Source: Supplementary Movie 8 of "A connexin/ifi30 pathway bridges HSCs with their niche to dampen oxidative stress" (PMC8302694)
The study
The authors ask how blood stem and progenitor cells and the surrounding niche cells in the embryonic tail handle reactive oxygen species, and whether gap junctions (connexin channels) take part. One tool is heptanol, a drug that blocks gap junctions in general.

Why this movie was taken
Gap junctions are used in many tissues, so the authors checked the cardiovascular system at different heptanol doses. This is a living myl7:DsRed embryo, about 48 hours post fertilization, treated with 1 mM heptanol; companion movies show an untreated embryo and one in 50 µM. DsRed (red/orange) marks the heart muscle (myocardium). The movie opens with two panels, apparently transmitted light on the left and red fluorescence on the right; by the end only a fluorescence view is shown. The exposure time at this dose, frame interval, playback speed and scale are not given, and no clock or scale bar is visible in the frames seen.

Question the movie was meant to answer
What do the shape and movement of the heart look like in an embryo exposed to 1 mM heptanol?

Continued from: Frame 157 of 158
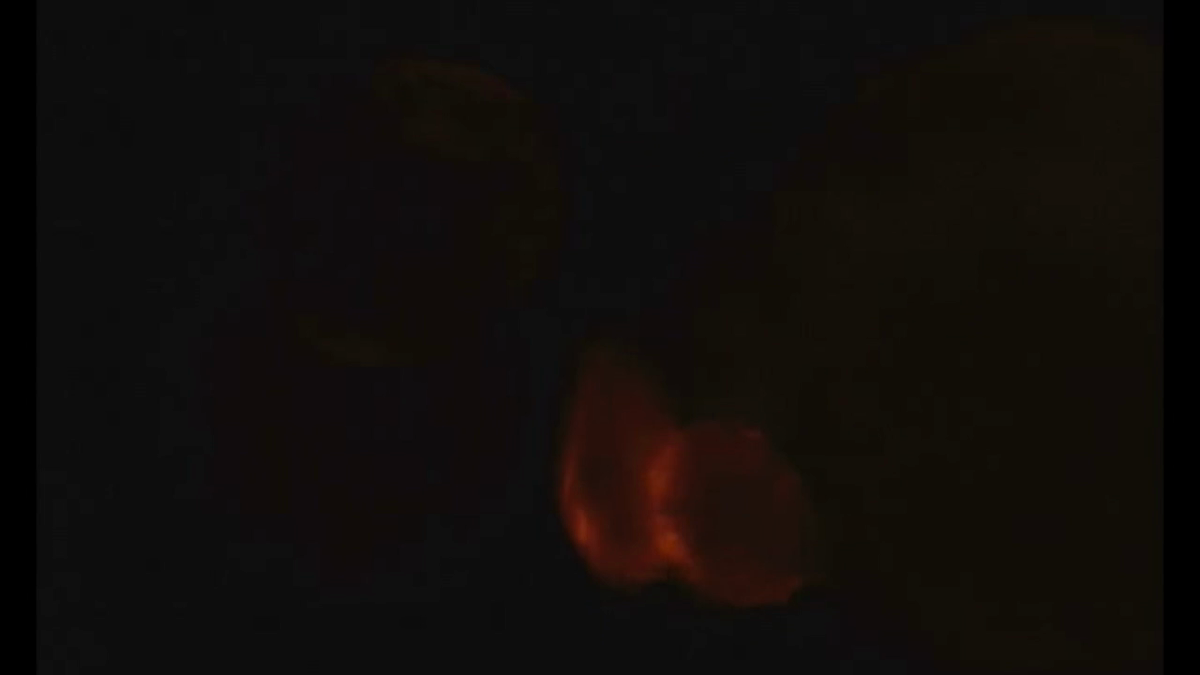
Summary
The 48-hour zebrafish heart normally pumps because pacemaker cells at the venous end depolarize, gap junctions pass that signal between cardiomyocytes, and the atrium contracts before the ventricle. In 1 mM heptanol, the heart kept two distinct DsRed-marked chambers, both holding red cells, but showed no effective pumping. It was not arrested. The wall between the chambers twitched weakly toward the atrium at frames 19–21, 25–27 and 43–45, was still from about frame 49 to 111, then twitched at frames 112–114, 118–120, 130–132, 136–138, 145–147 and 157–158, with a fainter movement near 124. In transmitted light the atrial red-cell pool shrank by about 15 to 20% and refilled at frames 37–39, 46–48 and 79–81.

The two signals do not coincide, so the panels were probably recorded separately. The ventricle never visibly narrowed with a twitch. Failed conduction, suppressed excitability and weak contractility remain possible causes of the lost pumping: at this dose heptanol can also block sodium and calcium channels (PMC9321110).

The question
The heart keeps its two-chambered form, with a rounded atrium and a tapered ventricle, both relaxed and blood-filled between twitches (frames 1, 78 and 155). Its movement is small, local and intermittent: the canal wall travels at most about 6% of the heart's length, against about 16% in the untreated companion, where both chambers alternate throughout. The 50 µM heart also moves strongly throughout. The movie therefore answers the question well for shape and for the loss of strong, coordinated pumping. The opening stillness counts for nothing, since the companion hearts are also motionless in DsRed through frame 9. Rate is not measurable: frame interval and playback speed are unknown, and the heart image is renewed only about every third frame. The untreated embryo has a similar clear space around its heart, so marked edema is not evident, but this compares one embryo per condition.

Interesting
First, movement is confined to the atrium or canal. This could mean conduction block or a ventricle that cannot respond. The canal can also fire by itself when the normal pacemaker fails (PMC8558220), so the twitches need not start at the sinus venosus. I am confident of the twitches, but not of their origin. Voltage and calcium imaging, with direct pacing of the ventricle, would separate these.

Second, the activity comes in runs. Twitches or weaker movements start 6 to 12 frames apart from frame 112 on, after some sixty frames of rest. Intermittent pacemaking or intermittent capture of the atrium is possible. Confidence is moderate for the silence and low for the cause, since small beats could be lost between images or to compression. Faster, time-stamped imaging would test it, and washout would show whether normal rhythm returns.

Third, the chambers stay relaxed and filled rather than shrinking in contracture, and each clear twitch relaxes at least partly by the next recorded image. This suggests that resting calcium stays low and the muscle is not grossly injured. The shape is clear, but the inference is only moderately secure. Calcium reporters, viability markers and comparison with a more selective connexin block would test it.

